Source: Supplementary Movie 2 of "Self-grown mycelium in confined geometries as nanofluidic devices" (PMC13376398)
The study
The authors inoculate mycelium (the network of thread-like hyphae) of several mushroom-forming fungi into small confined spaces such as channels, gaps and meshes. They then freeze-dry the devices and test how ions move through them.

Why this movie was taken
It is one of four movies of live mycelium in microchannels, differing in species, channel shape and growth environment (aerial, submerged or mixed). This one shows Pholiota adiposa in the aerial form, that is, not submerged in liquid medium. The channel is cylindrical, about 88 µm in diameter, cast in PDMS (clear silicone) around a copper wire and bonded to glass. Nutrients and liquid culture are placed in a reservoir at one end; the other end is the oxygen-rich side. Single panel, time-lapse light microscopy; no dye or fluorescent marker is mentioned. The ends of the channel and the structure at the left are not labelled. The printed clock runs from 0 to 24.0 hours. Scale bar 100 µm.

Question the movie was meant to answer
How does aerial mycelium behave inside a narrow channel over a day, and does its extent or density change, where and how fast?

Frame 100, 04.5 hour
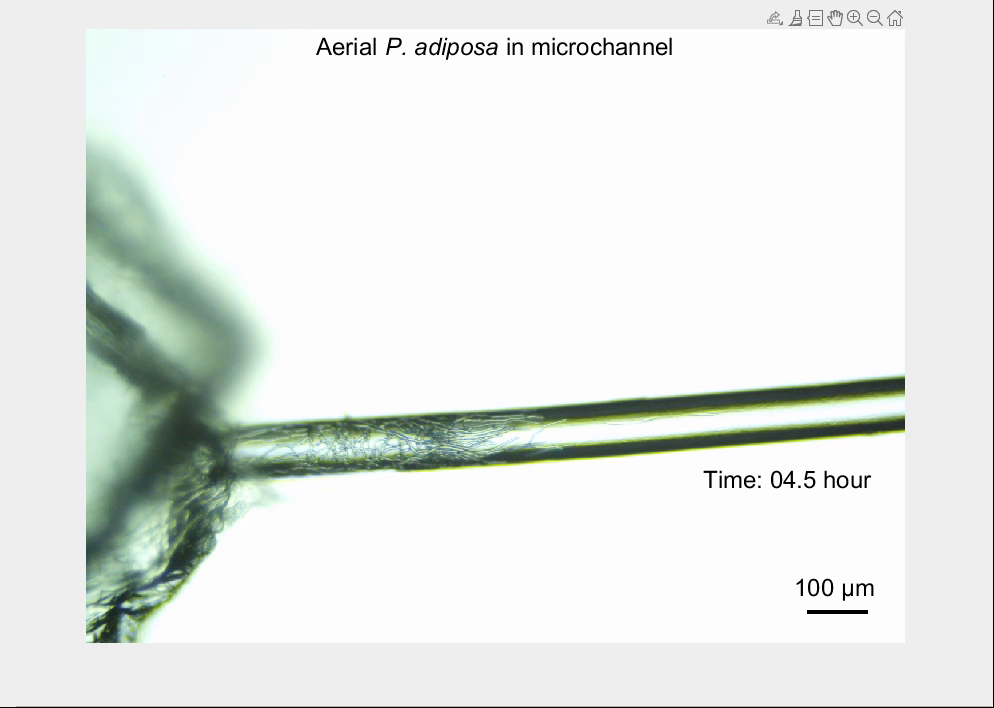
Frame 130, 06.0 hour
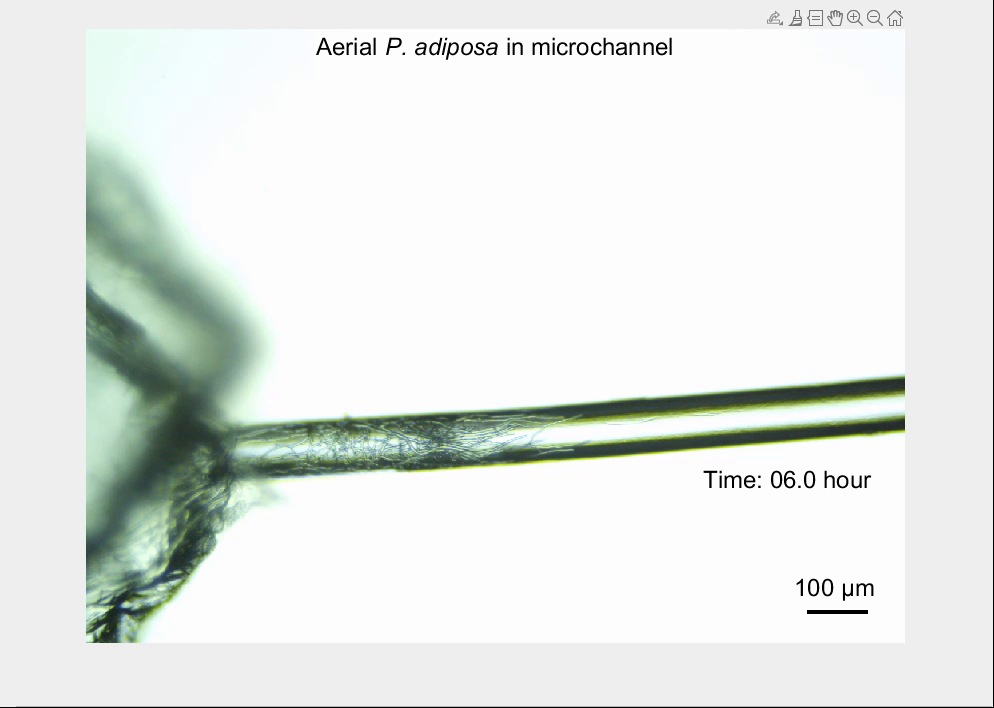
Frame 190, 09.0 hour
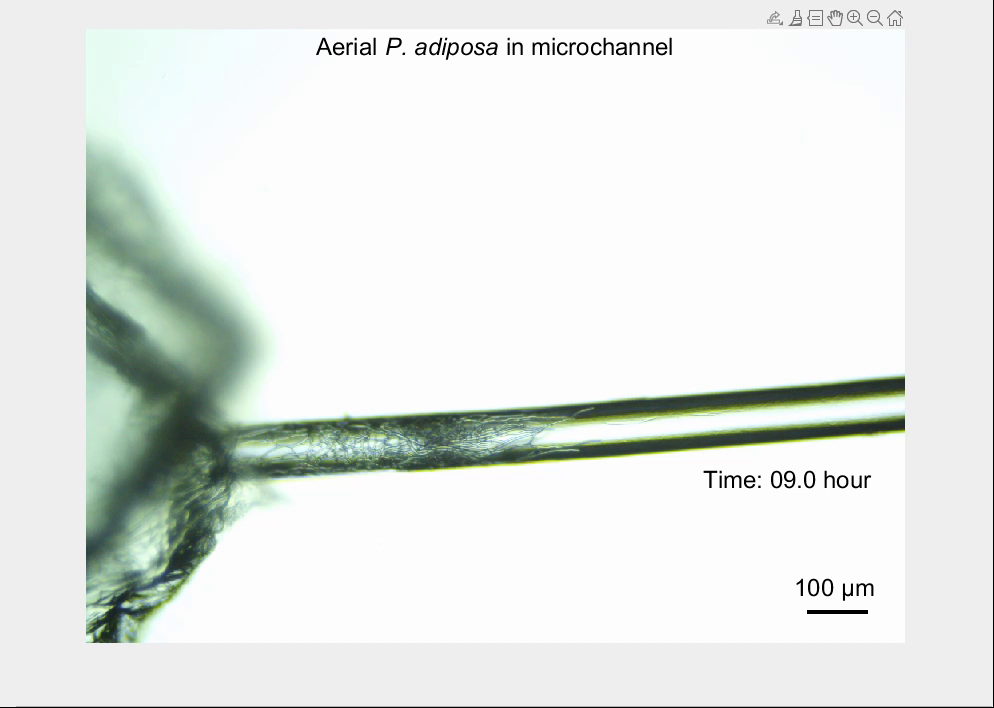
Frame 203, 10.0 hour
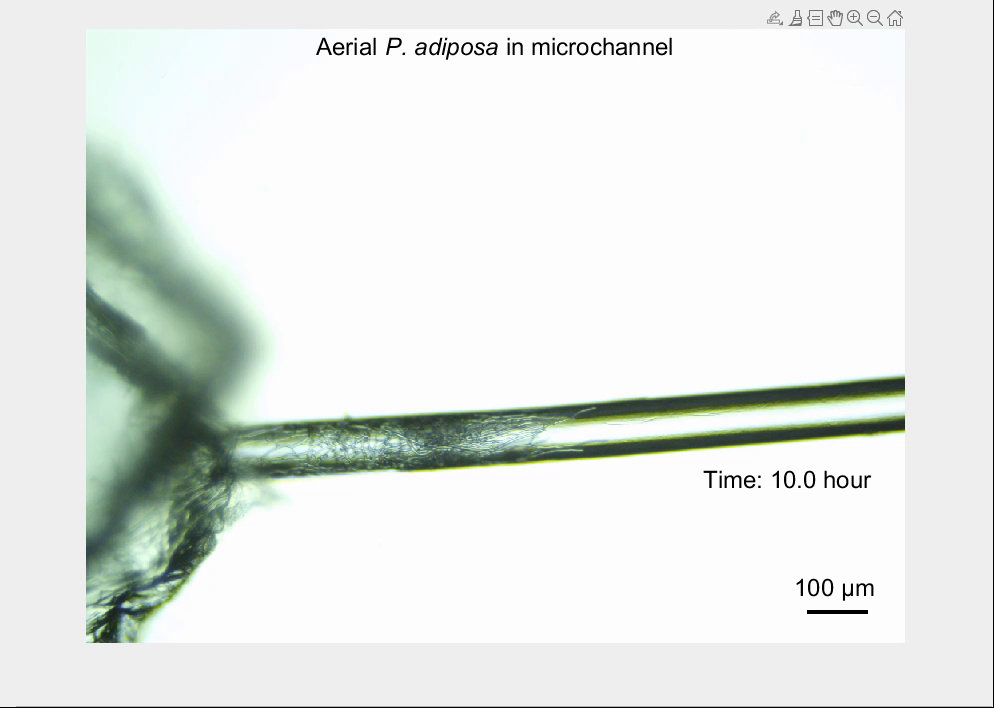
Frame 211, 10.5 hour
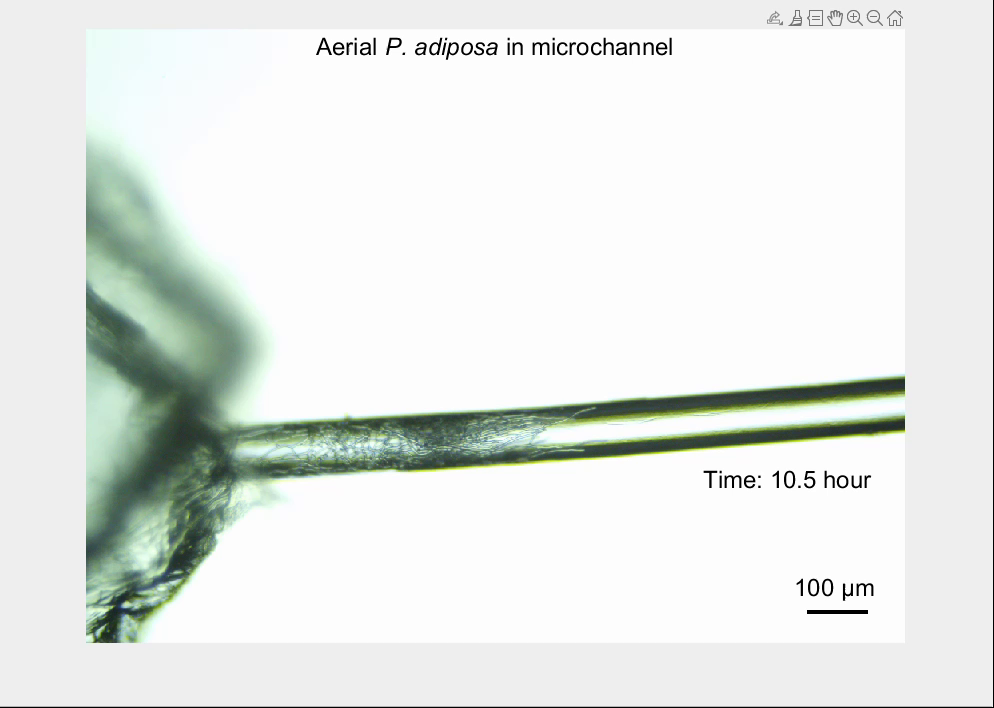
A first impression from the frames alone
An opaque plug starts at one interior site and spreads toward both the mouth and the front. Seen: the channel does not fill from the mouth or evenly behind the tips. One patch well behind the leaders darkens from about 4.5-6 h, passes almost no light by about 15 h, and spreads both ways. The mouthward spread crosses old hyphae whose paths had not changed. The mesh nearer the presumed supply stays translucent. Established: air-filled hyphal mats scatter light strongly, and branching can continue behind the front. Inference: secondary branching is switched on at one place and recruits neighbouring stretches, perhaps where incoming supply and oxygen balance. A liquid front from the reservoir would move one way. Such a plug could dominate ion transport through the device after drying.

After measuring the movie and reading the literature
Fungal threads thicken into an interior dark plug
In the one air-filled tube filmed, the fungal patch that was already densest at the start, about a third of a millimetre inside, kept thickening until almost no light passed, and the dark zone widened both ways while the stretch nearest the food stayed see-through.

In the one aerial channel filmed (1 of 1), an opaque belt forms inside the tube and widens both ways. The darkest point sits 325-331 µm from the mouth and falls from grey level 178 to 67, about the level of the channel's dark walls. At a middle threshold the belt grows from 320-341 µm at 5 h to 228-487 µm at 24 h, about 5 µm/h toward the mouth and 8 µm/h forward. The mesh within about 100 µm of the mouth hardly changes.

The first reader's timing needs correcting: the site was already the densest at time zero and darkens from the first hours, so no switch-on is seen. Close-ups show filaments added between older hyphae that keep their positions, which favours real infilling over drift, focus or exposure.

Why it spreads is not settled. I first thought starting density explained it; that test failed in the central strip (rank correlation 0.04; 0.13 mouthward), although it passed off centre. Onset times are ordered outward, from 2.5 h at 330 µm to 11.5 h at 210 µm, as recruitment from the belt would predict. Yet a smooth exponential rise fits better than a delayed start at all four mouthward positions, as graded local rates would predict. Forward, two of five positions prefer a delayed start, but arrival of tips confounds them. I prefer graded local thickening and leave recruitment at about one in four.

Wetness is the other serious rival. Liquid makes the network nearly transparent in Movies 3 and 4, so a wet mouth end could look thin. A step in the lower channel edge stays at 262-264 µm until 22 h, then moves 11 µm mouthward, too late to drive most of the darkening. Hyphal length per volume was not measured.

There is no replicate: 0 of 2 other P. adiposa movies show it, but both are liquid-filled.

The source paper displays the belt. Fig. 3d appears to be this same channel, and by eye its edges barely move from 36 to 48 h. Supplementary Fig. 16 plots darkening in one box inside it and calls it a denser network. In the passages read, the paper does not describe the interior start, the mouthward widening or the clear mouth side. Densification behind leading tips is known in Podospora and mycorrhizal networks. What remains new is the axial pattern in a single channel. Aerial channels of different length, with stained hyphae counted along the axis, would decide.

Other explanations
1. Branching switched on at one place and recruiting neighbours (first reader): about 25%. For: ordered onset and ordered threshold times both ways; delayed start preferred at 390 and 420 µm. Against: the site was already densest at 0 h, so no switch-on is seen; smooth exponential preferred at 4 of 4 mouthward positions. Not excluded.
2. Wetness: a liquid film keeps the mouth-side mesh clear and its retreat darkens it: about 15%, mainly as a reason why the mouth side looks thin. For: liquid-filled channels in Movies 3 and 4 are clear with thin edges, air-filled lengths have thick dark walls. Against: a step in the lower channel edge stays at 262-264 µm until 22 h and reaches 253 µm only at 24 h, after most mouthward darkening; filaments are seen being added. Its late move in the same direction counts for the rival. A film that does not show at the edge was not tested.
3. Position set by oxygen against supply: about 10%, could underlie the graded rates; needs channels of other lengths.
4. Focus, exposure or drift artefact: under 2%.

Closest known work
Nearest: PMC13376398 (source, opened in passages), same channel and same darkening in one box, attributed to density; no analysis along the axis.
PMC10213032 (opened, passages): Podospora anserina; lateral branches from anywhere densify already explored space. Same: thickening behind leading hyphae. Differs: flat culture, whole-network density.
PMC11882455 (opened, passages): mycorrhizal networks as a travelling wave, tips leading, hyphae densifying behind to a constant density. Differs: here the mouth side stays clearer than the belt; different fungi.
PMC11684722 (opened, passages): seven soil fungi in PDMS channels; no plug in the passages read.
PMC7691488 was opened by mistake and is unrelated.
Left as new: only the axial pattern in one channel, an interior belt that also widens toward the supply.

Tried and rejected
Starting density as predictor of thickening: not robust, failed in the central strip. Moving liquid edge as driver: the lower-edge step did not move until after most mouthward darkening. Exposure drift: corrected with an out-of-channel reference. First straightening was spoiled by the clock text and redone. Movie 4: a faint dim band about 300-340 µm from the left end of the analysed strip, 214 against 222-228 beside it, stops changing by about 7 h; in liquid and too faint, not counted as a repeat. Movie 3: no interior start in view, darkest at the left of the field. Early growth rates at 60-210 µm come from very low optical density and were not used.

